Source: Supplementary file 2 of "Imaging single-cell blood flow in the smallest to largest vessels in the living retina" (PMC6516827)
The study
The authors use adaptive optics scanning light ophthalmoscopy, without dye, to image blood cells in retinal vessels of living, anaesthetised C57BL/6J mice, and software to measure their speed.

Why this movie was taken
It is the example line-scan data from one 25.3 µm retinal arteriole, without the velocity overlay. It is not an ordinary picture of the vessel: one line, oblique to the vessel, is scanned at 15 kHz (796 nm backscatter) and successive lines are stacked side by side. Vertical is position along the line, horizontal is time. Bright diagonal streaks are single blood cells; a more vertical streak means a faster cell; near-horizontal lines are nearly stationary tissue. About 1 s in total. If each of the 480 columns is one scan line, a frame covers about 32 ms and the 32 frames are successive stretches (inferred). Called raw, but the flat grey suggests background subtraction (unsure). No scale bar or clock is visible.

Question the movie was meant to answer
Can single blood cells be followed in this vessel, and how does their motion vary with position and time?

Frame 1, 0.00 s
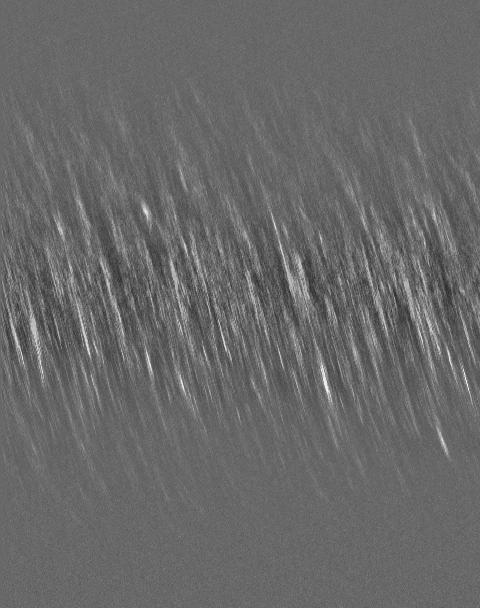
A retinal arteriole carries blood from the central retinal artery toward the capillaries that feed the inner retina. Its endothelial tube, wrapped in smooth muscle, holds plasma densely packed with red cells, with far fewer white cells and platelets. The heart drives the flow in pulses, while drag at the wall slows the outer layers, so cells near the axis should travel fastest. In anaesthetised mice a heartbeat usually lasts a few tenths of a second, so about 1 s of recording should span several beats. The experiment tests whether unlabelled cells can be followed one by one through this pulse and across the lumen.

At present the arteriole is well perfused, and its cells all move in one direction: every clear streak slants the same way. Cells near mid-lumen trace the steepest paths and those toward both walls shallower ones, so flow is already sheared, fastest near the axis. Many cells can be told apart, though crowding in the middle blurs some together. Their uneven brightness probably reflects orientation and depth of focus rather than cell type. Mid-lumen paths lose roughly a tenth of their steepness between the start and end of this ~32 ms stretch, so the recording probably opens partway down the falling phase of a beat. The surrounding tissue gives no moving signal.

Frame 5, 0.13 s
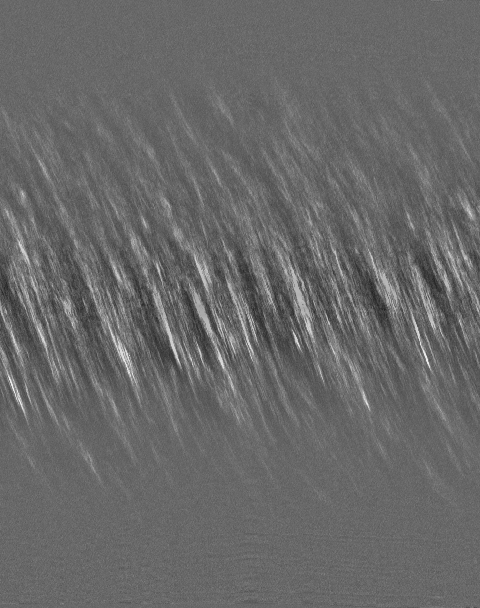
The blood is slowing down. Over these 0.13 s the paths of mid-lumen cells tilt gradually and become modestly but clearly less steep, and many cells toward the walls follow suit. Every traceable cell still moves downstream, and the axial cells remain fastest, so the whole sheared stream has decelerated without stalling or reversing.

The likeliest cause is the falling phase of a heartbeat: as ejection wanes, the driving pressure drops, while recoil of the elastic arteries upstream keeps blood moving forward. Constriction of the smooth muscle is a less likely explanation, because it usually takes longer and the cell-filled lumen does not visibly narrow. Faint, near-horizontal traces in the tissue beside the vessel suggest that eye motion is too small to mimic the change.

Slower cells stay longer in the beam, which probably explains why individual mid-lumen cells, or small clusters, now stand out more clearly. The dark gaps between them may be plasma or weakly scattering cells.

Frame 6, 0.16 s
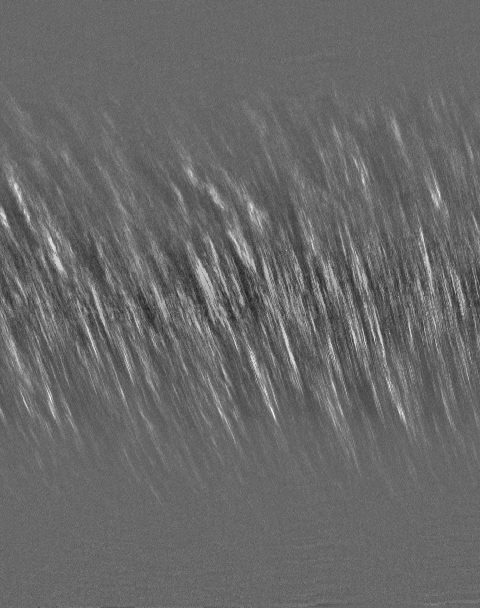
The arteriole's blood is now speeding up again, probably because the pressure pulse of the next heartbeat has arrived. Cells passing early in this ~32 ms stretch still trace the shallower paths of the slowed stream. Later, mid-lumen paths become markedly steeper, some perhaps twice as steep, and cells toward both walls steepen too. Flow stays in one direction and the axial cells still lead, so the whole sheared stream accelerates together. In a vessel this narrow viscosity outweighs inertia, so a rise in driving pressure should reach every layer almost at once.

The speed climbs within a few tens of milliseconds, whereas the earlier decline was gradual. That asymmetry fits brisk ventricular ejection followed by slower elastic runoff, and further weakens smooth-muscle constriction as the cause of the slowing. The tissue traces beside the vessel remain nearly horizontal, which argues against eye motion. Faster cells leave narrower, more closely packed traces, yet many can still be followed singly.

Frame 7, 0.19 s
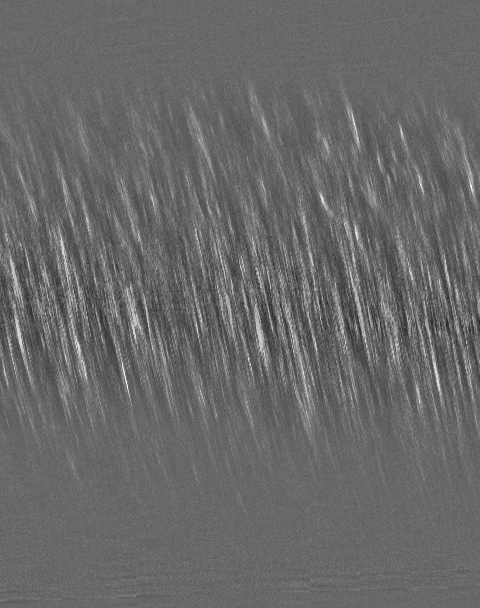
The arteriole's blood is still gaining speed as the pressure pulse builds. Mid-lumen cells enter this stretch on paths about as steep as those at the end of the last one, then steepen by a further tenth or so, mostly in the final third. Cells toward both walls also keep their steeper paths but still trail the axial stream, so the whole sheared profile stays scaled up. The surge therefore has two parts: a jump within about 15 ms, then a slower climb through this stretch, with no fall yet to mark the systolic peak. Driving pressure probably rises in the same way, since flow in so small a vessel follows it almost without delay.

One bright cell between the axis and a wall crosses more slowly than its neighbours. It probably lies at another depth, closer to the front or back wall, because the beam collects light from cells at several depths. Tissue beside the vessel drifts slowly upstream, at only about one per cent of axial cell speed, far too little to account for the cells' motion. Many cells remain separable, though the axial ones crowd closely.

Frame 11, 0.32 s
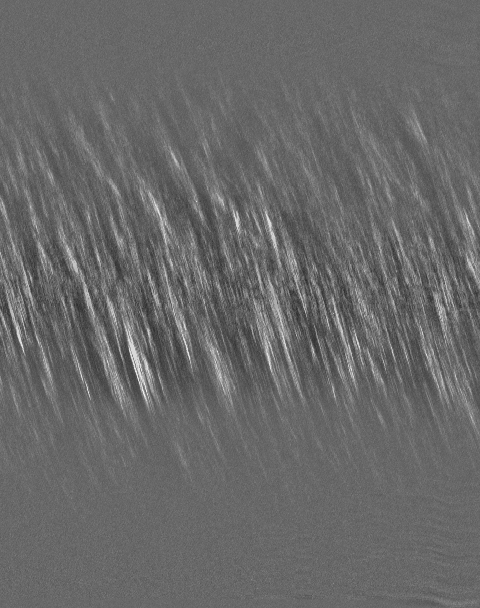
The arteriole has reached and passed its systolic peak and is slowing again, the second falling phase in this recording. Mid-lumen paths are steepest at about 0.23 s, some 50 ms after the upstroke began. They then tilt progressively, and by 0.32 s they have lost roughly a third of their steepness. Cells toward both walls slow too, and all traceable cells still move downstream. A brisk rise followed by this longer decline repeats the earlier asymmetry and strengthens the heartbeat explanation: pressure probably runs off through the downstream vessels while arterial recoil sustains the flow. No new upstroke has appeared about 0.16 s after the last one began, so the beat probably lasts longer than that.

A few cells near one wall, clearest late in the 0.23 s stretch and at 0.29 s, trace paths only a third to a half as steep as the axial stream, as expected in the slow marginal layer; they are too quick for leukocytes rolling on endothelium. Tissue on both sides of the vessel drifts upstream until about 0.25 s, then slides back by 0.30 s, about 10 µm each way and far too slowly to explain the cells' slowing. As cells slow, their paths broaden and separate more easily.

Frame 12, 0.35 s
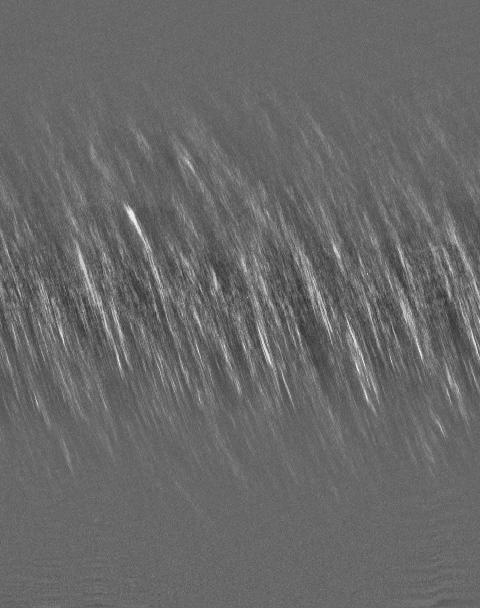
The arteriole remains in the falling phase of this beat, but its cells are now slowing only gently. Mid-lumen paths are at most a little shallower than at 0.32 s, while some cells near the walls slow more clearly and one very faint trace at the margin is much shallower. All traceable cells still move downstream. Arterial recoil is probably sustaining this flow as driving pressure runs off, and no new upstroke has come about 0.19 s after the last began.

One bright trace runs unbroken from partway out toward one wall well across the stream in about 5 ms, steepening toward mid-lumen. The stream as a whole does not speed up at that moment, so this is local: probably one cell, or several in close file, sampled across faster layers of the sheared flow. Its brightness could come from favourable orientation or focus, and alone does not identify a white cell. Tissue traces beside the vessel only ripple slightly.

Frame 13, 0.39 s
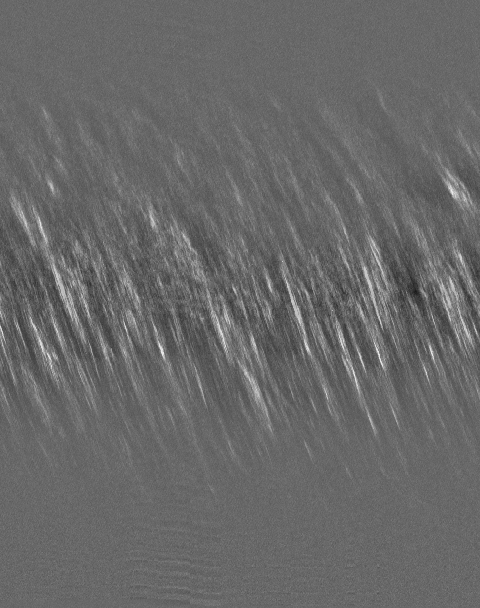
The arteriole's blood has settled to a nearly steady late-beat flow. Mid-lumen paths are about as steep as at 0.35 s and vary more from cell to cell than from the start of this stretch to its end. All traceable cells still move downstream, and those toward both walls still lag. The decline has flattened rather than continued toward a stop, probably because arterial recoil keeps up the driving pressure. About 0.23 s after the last upstroke began, no new one is evident.

Late in the stretch, a broad bright trace partway out toward one wall is shallower than most of its neighbours and contains several fine parallel lines. It is probably a small group of cells travelling together near the front or back wall; a single larger cell, such as a leukocyte, is possible but cannot be confirmed without a label. At about the same time a dark gap crosses mid-lumen, perhaps plasma or weakly scattering cells. Single cells remain easy to follow.

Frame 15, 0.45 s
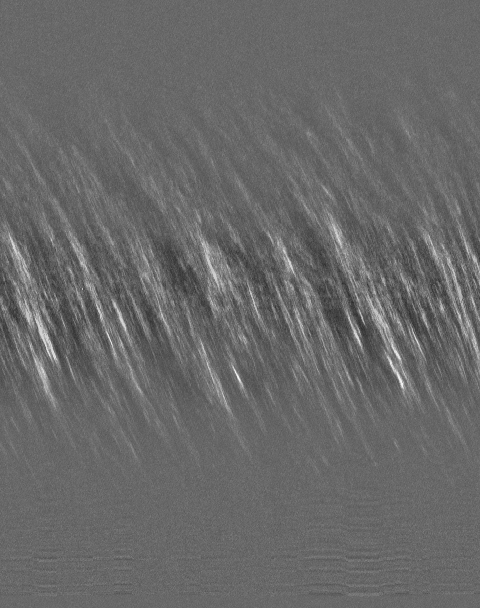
The arteriole's blood slows slightly further to the bottom of its late-beat flow, and the next pressure pulse begins just as this stretch ends. Mid-lumen paths at 0.42 s are nearly as steep as at 0.39 s, then by 0.45 s many are modestly shallower, though cell-to-cell scatter is nearly as large as the change. In the last few milliseconds, about 0.3 s after the previous upstroke began, mid-lumen paths start to steepen. All traceable cells move downstream throughout and axial cells still lead. Driving pressure was probably running off slowly while arterial recoil kept the vessel perfused; a beat of about 0.3 s is plausible for an anaesthetised mouse.

The cells are also less evenly spread: fine, closely packed traces at 0.42 s give way to brighter files separated by dark gaps in mid-lumen. Clusters alternating with plasma or weakly scattering cells are the likely cause, with orientation and focus contributing. Some files can be followed across much of the lumen for about 5 ms, while the tissue beside the vessel barely shifts.

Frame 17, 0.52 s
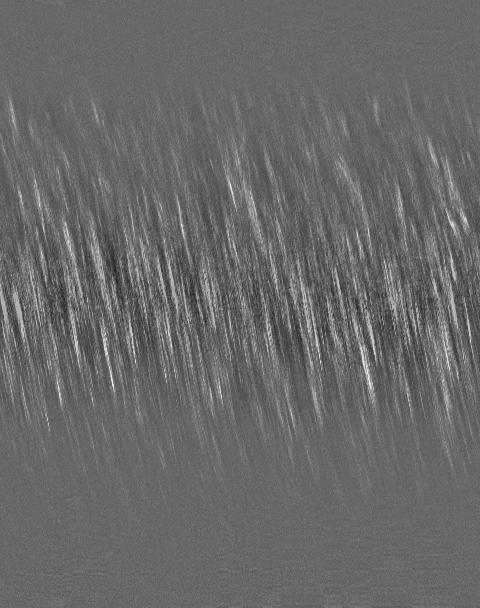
The arteriole has received another pressure pulse, the second upstroke caught in this recording. Mid-lumen paths steepen quickly through 0.48 s, from the slow flow at its start to nearly twice that within about 15 ms. They keep climbing, and near 0.52 s they are a little over twice as steep as at 0.45 s. A slight easing follows by the end of the stretch, so the systolic peak probably falls here, about 45 ms after the rise began.

Cells toward both walls speed up too yet still lag the axis, as expected when driving pressure lifts the whole sheared stream. Upstrokes near 0.17 and 0.47 s give a beat of about 0.3 s, or 200 per minute, plausible under anaesthesia. The repeat strongly favours the heartbeat over smooth-muscle changes.

Beside the vessel, tissue shifts slightly around 0.48 s, perhaps from pulsation or eye motion, but far too little to explain the acceleration. The broad bright files and dark gaps give way to finer traces, probably because faster cells and plasma gaps cross the beam more briefly.

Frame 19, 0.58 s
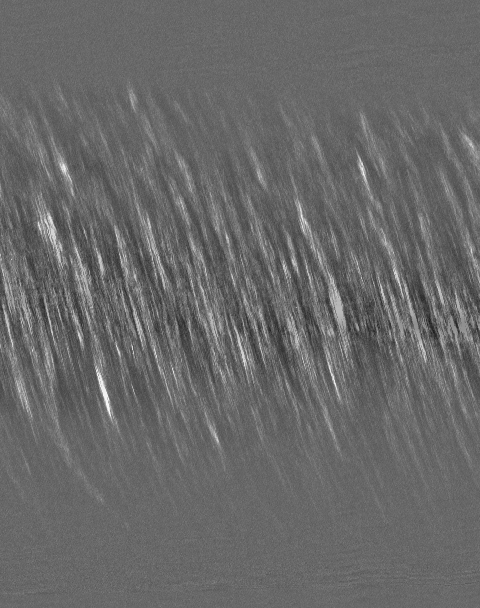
The arteriole has passed this beat's systolic peak and its blood is slowing, the third falling phase in the recording. Mid-lumen paths are already about a fifth shallower at 0.55 s and a third shallower by 0.58 s. Cells toward both walls slow as well, and every traceable cell still moves downstream. The decline sets in within about 0.06 s of the last upstroke's start, much as in the previous beat, and is steepest at first, so arterial pressure is probably running off again.

Near one wall, a faint trace early in the 0.58 s stretch bends and flattens as it nears the margin, to less than half its initial steepness. It is probably one cell, or a close file of cells, sampled across progressively slower layers, as wall drag would produce.

A broad, very bright body also crosses mid-lumen at about its neighbours' slope. Its evenly flat signal suggests detector saturation, so brightness cannot separate a white cell from a well-oriented red cell or cluster. Tissue beside the vessel drifts slowly upstream, far too little to explain the slowing.

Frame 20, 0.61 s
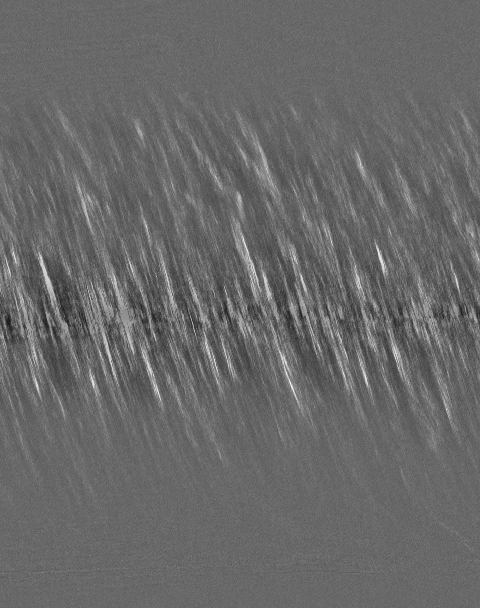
The arteriole continues down the falling phase of this beat, but its cells slow only a little more. Mid-lumen paths are about as steep as late in the 0.58 s stretch, or slightly shallower, while many cells toward one wall trace more clearly shallow ones. All traceable cells still move downstream. About 0.14 s after the last upstroke began, this resembles the gentle decline of the previous beat, so arterial recoil is probably again sustaining flow as pressure runs off.

Late in the stretch, a faint trace near the opposite wall flattens as it reaches the margin, much like the one at 0.58 s. This second example supports drag in the slow marginal layer.

Flat, very bright patches recur in one narrow mid-lumen band as different cells cross it. The brightness therefore probably depends on strong local reflection and saturation there, further weakening it as evidence for a white cell.

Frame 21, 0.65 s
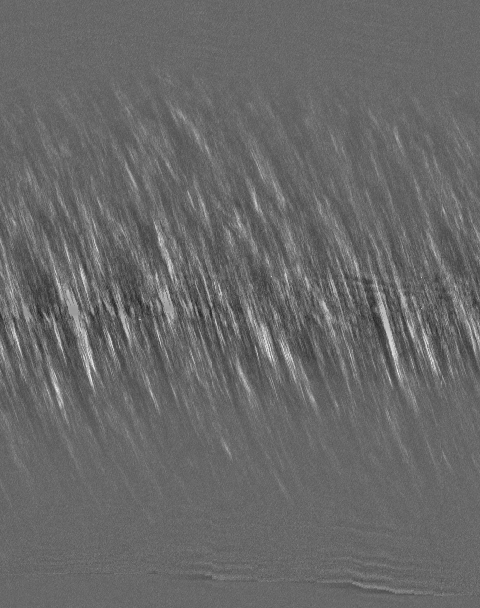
The arteriole's blood holds its gentle late-beat flow: mid-lumen paths scatter around the same steepness as at 0.61 s, cells toward the walls still lag, and none reverses. About 0.18 s after the last upstroke began, arterial recoil is probably still sustaining the flow, and no new pressure pulse has arrived.

What changed is the retina itself. Its slow upstream drift ended by about 0.63 s; a tissue trace beside the vessel, flat at first, now slides back downstream along the scan line in two small steps during the second half of this stretch. Breathing, vascular pulsation or eye movement could cause this, and this stretch cannot separate them. The displacement is small beside the distance cells travel, and mid-lumen paths do not steepen with it, so it barely biases their speed.

Near-horizontal dark lines also appear in mid-lumen during the later step, and the narrow saturating band becomes less distinct. That band was also visible near 0.23 s, when the retina was likewise displaced upstream. It therefore probably comes from a fixed reflection, perhaps at the vessel wall, that moves in and out of the scan line with the tissue, rather than from particular cells.

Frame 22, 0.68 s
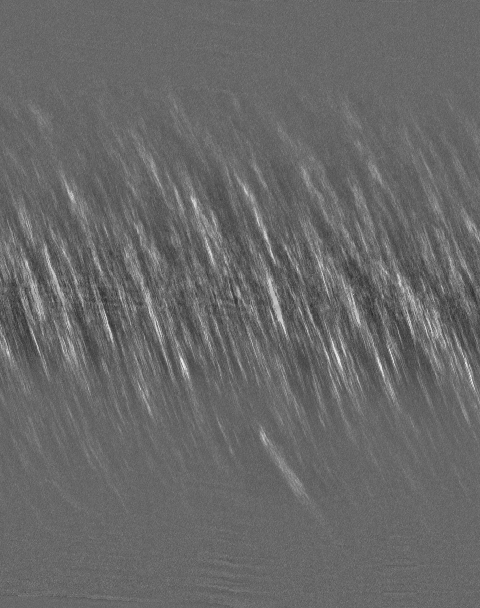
The arteriole is still in late-beat flow, and its blood has slowed slightly further. Many mid-lumen paths are modestly shallower than at 0.65 s, most clearly late in this stretch, although scatter between cells is nearly as large as the change. Every traceable cell still moves downstream. About 0.21 s after the last upstroke began, no new pressure pulse has arrived, as expected if the beat lasts about 0.3 s.

The clearest event is near one wall, where an unusually bright, broad body passes for about 4 ms at roughly half the axial speed, as expected in the slow marginal layer. Its path may flatten a little toward the margin, but the bend is slight. It could be a well-oriented red cell, a small group or a leukocyte carried in the stream, but it is much too fast to be rolling on endothelium.

The tissue trace drifts only a little further before fading. The saturating patches have nearly gone from mid-lumen although bright cells still cross, consistent with a reflection that moved with the retina.

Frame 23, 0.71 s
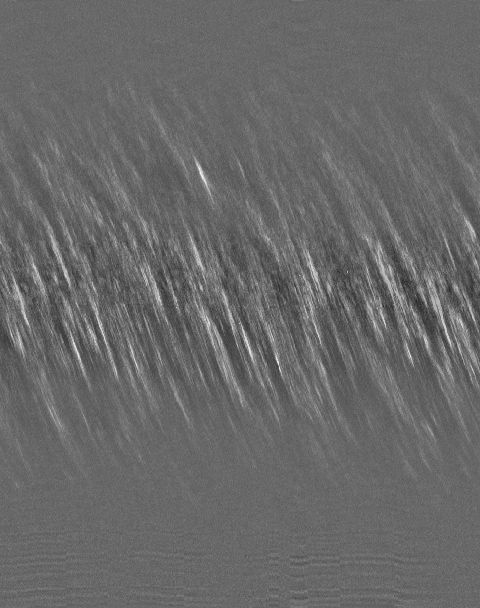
The arteriole is still in the falling tail of this beat, and its blood has at most slowed slightly. Many mid-lumen paths are a little shallower than at 0.68 s, though cell-to-cell scatter is about as large as the difference, and no sustained steepening appears by the end of the stretch. Every traceable cell still moves downstream. About 0.24 s after the last upstroke began, arterial recoil is probably still maintaining flow; a 0.3 s beat would put the next pulse near 0.77 s.

One compact bright cell, or close file of cells, appears to leave a faint, shallow path near the wall and steepen toward the axis, as expected if the scan samples progressively faster layers.

Parallel tissue traces beside the vessel ripple and make small steps, far too small to explain the cells' motion. Bright cells still cross mid-lumen, but the flat, saturated band seen there while the retina was displaced upstream, near 0.61 s, is absent. That again suggests a fixed reflection rather than a property of the cells.

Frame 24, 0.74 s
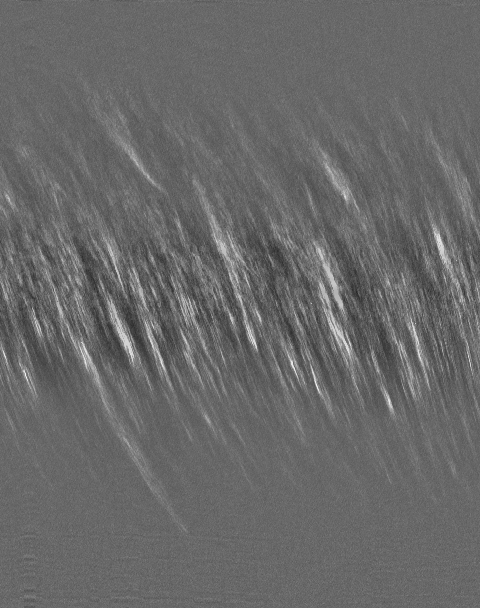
The arteriole is finishing this beat's slow tail, and the next pressure pulse arrives as the stretch ends. Mid-lumen paths resemble those at 0.71 s for most of it; in the last 7 ms or so they steepen by about a third, leaving fine, steep traces at the very end, just under 0.3 s after the last upstroke began. That timing fits the beat. No cell reverses.

The clearest single-cell event is one cell, or a close file, followed for about 7 ms from the edge of mid-lumen far toward one wall. Its path slows progressively to roughly half its initial steepness, the longest example yet of wall drag. Toward the opposite wall, another bright trace stays shallow as it approaches the axis instead of steepening, so that cell probably lies nearer the front or back wall.

Broad, bright mid-lumen files follow the flow between dark gaps, probably clustered cells and plasma. The tissue ripples briefly at first, then stays nearly flat.

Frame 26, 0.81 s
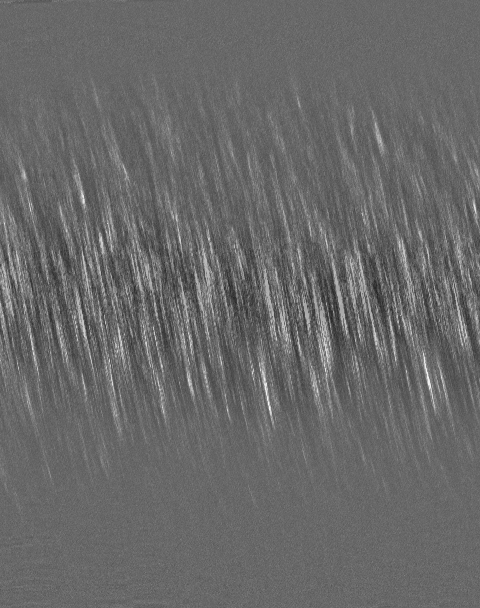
The third pressure pulse, which began at the end of the 0.74 s stretch, has taken full hold of the arteriole. Mid-lumen cells trace much steeper paths throughout 0.77 s, and by 0.81 s they are about twice as steep as early in the 0.74 s stretch. Most of the gain is already present at 0.77 s; the flow then steepens modestly to a maximum near 0.82 s, probably the systolic peak, and begins to ease as the stretch ends.

Many cells toward both walls also speed up, though those nearest the margins generally still lag the axis. Upstrokes near 0.17, 0.47 and 0.76 s give two successive intervals of about 0.3 s, strong support for cardiac driving, although two intervals cannot establish how regular the rhythm is.

Tissue beside the vessel makes small steps during 0.77 s, somewhat like the shift near 0.48 s; pulsation could link them, but shifts also occurred between upstrokes. As before, fast flow leaves finer, crowded traces, making axial cells harder to separate.

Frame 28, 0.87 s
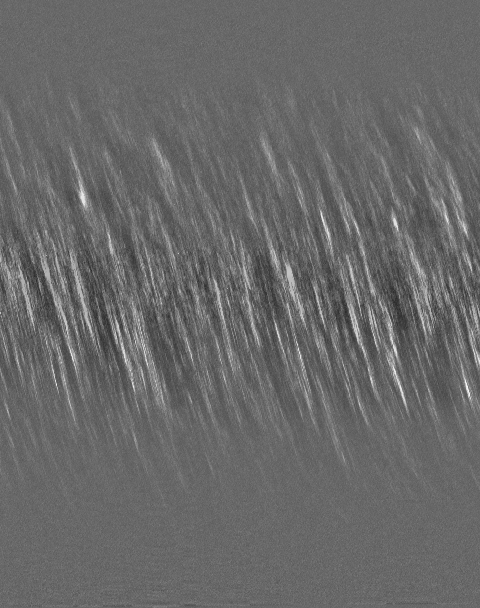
The arteriole has left its third systolic peak, and its blood is slowing for the fourth time in this recording. Mid-lumen paths are already about a fifth shallower at 0.84 s and nearly a third shallower by 0.87 s. Cells toward both walls slow as well, the outermost still lagging the axis, and every traceable cell keeps moving downstream.

The decline is clear within about 0.08 s of the upstroke near 0.77 s, much the same delay as in the previous beat, and again it is steepest at first, so its timing as well as its shape recurs. Ejection is probably waning while arterial recoil carries the flow on. Smooth muscle would be unlikely to repeat this so closely, and the cell-filled lumen does not visibly narrow.

As the stream slows, cells or close files again separate between dark gaps in mid-lumen, some traceable well toward one wall. Tissue beside the vessel stays nearly flat, so eye motion cannot explain the slowing.

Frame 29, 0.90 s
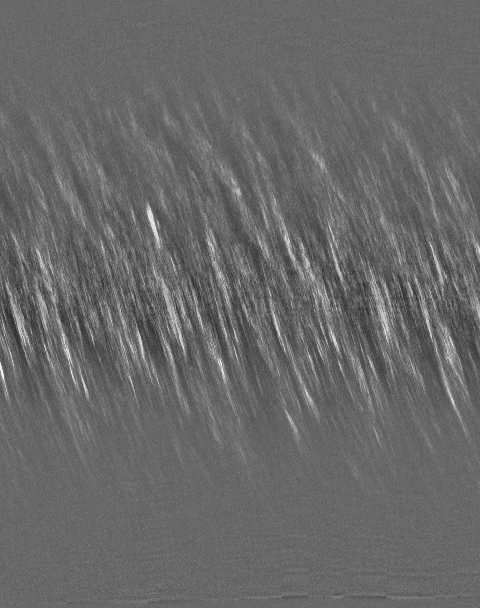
The arteriole is moving further down the falling phase of its third captured beat, and its blood has slowed only modestly. Many mid-lumen paths are somewhat shallower than at 0.87 s, although a few cells still pass as steeply. Cells near one wall lag more clearly. No traceable cell stalls or reverses. About 0.13 s after the upstroke near 0.77 s, this matches the easing seen at 0.61 s in the previous beat, so arterial recoil is probably again sustaining flow as pressure runs off.

From that slower margin, a broad file, perhaps several cells in succession, starts shallow and steepens toward the axis, again consistent with wall drag. Cells or small clusters remain traceable between dark gaps.

The tissue beside the vessel, nearly flat at 0.87 s, now drifts slightly upstream in small steps. Pulsation, breathing or eye movement could move it, but the shift is far too small to explain the slowing.

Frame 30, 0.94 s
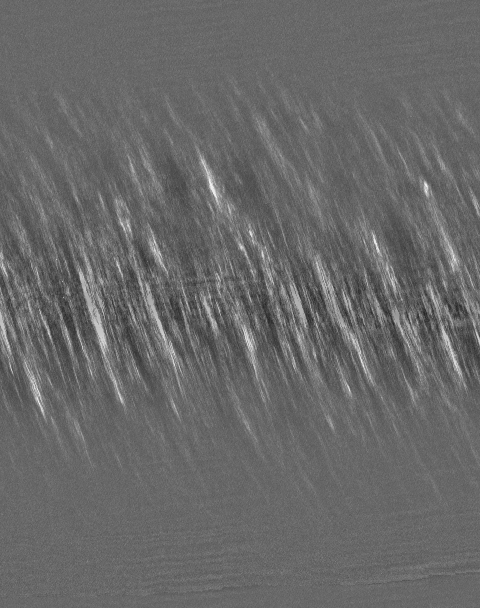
The arteriole is still easing down into its late-beat flow. Mid-lumen cells travel about a tenth slower than at 0.90 s, though scatter between cells is nearly as large as the change, and none stalls or reverses. About 0.17 s after the upstroke near 0.77 s, this gentle decline resembles those at 0.35 and 0.65 s, so arterial recoil is probably again sustaining flow. Broad, bright axial files, probably single cells or small clusters, remain traceable between dark gaps for several milliseconds.

The retina's upstream drift, slight at 0.90 s, is now clearer: tissue traces beside the vessel slope steadily, and near-horizontal dark lines reappear in mid-lumen, as they did during the drift at 0.65 s. That earlier drift ran downstream at nearly the same point in the beat, so simple arterial pulsation is less likely than breathing or eye movement. The drift amounts to only a few per cent of axial cell speed, so it barely biases the flow reading.

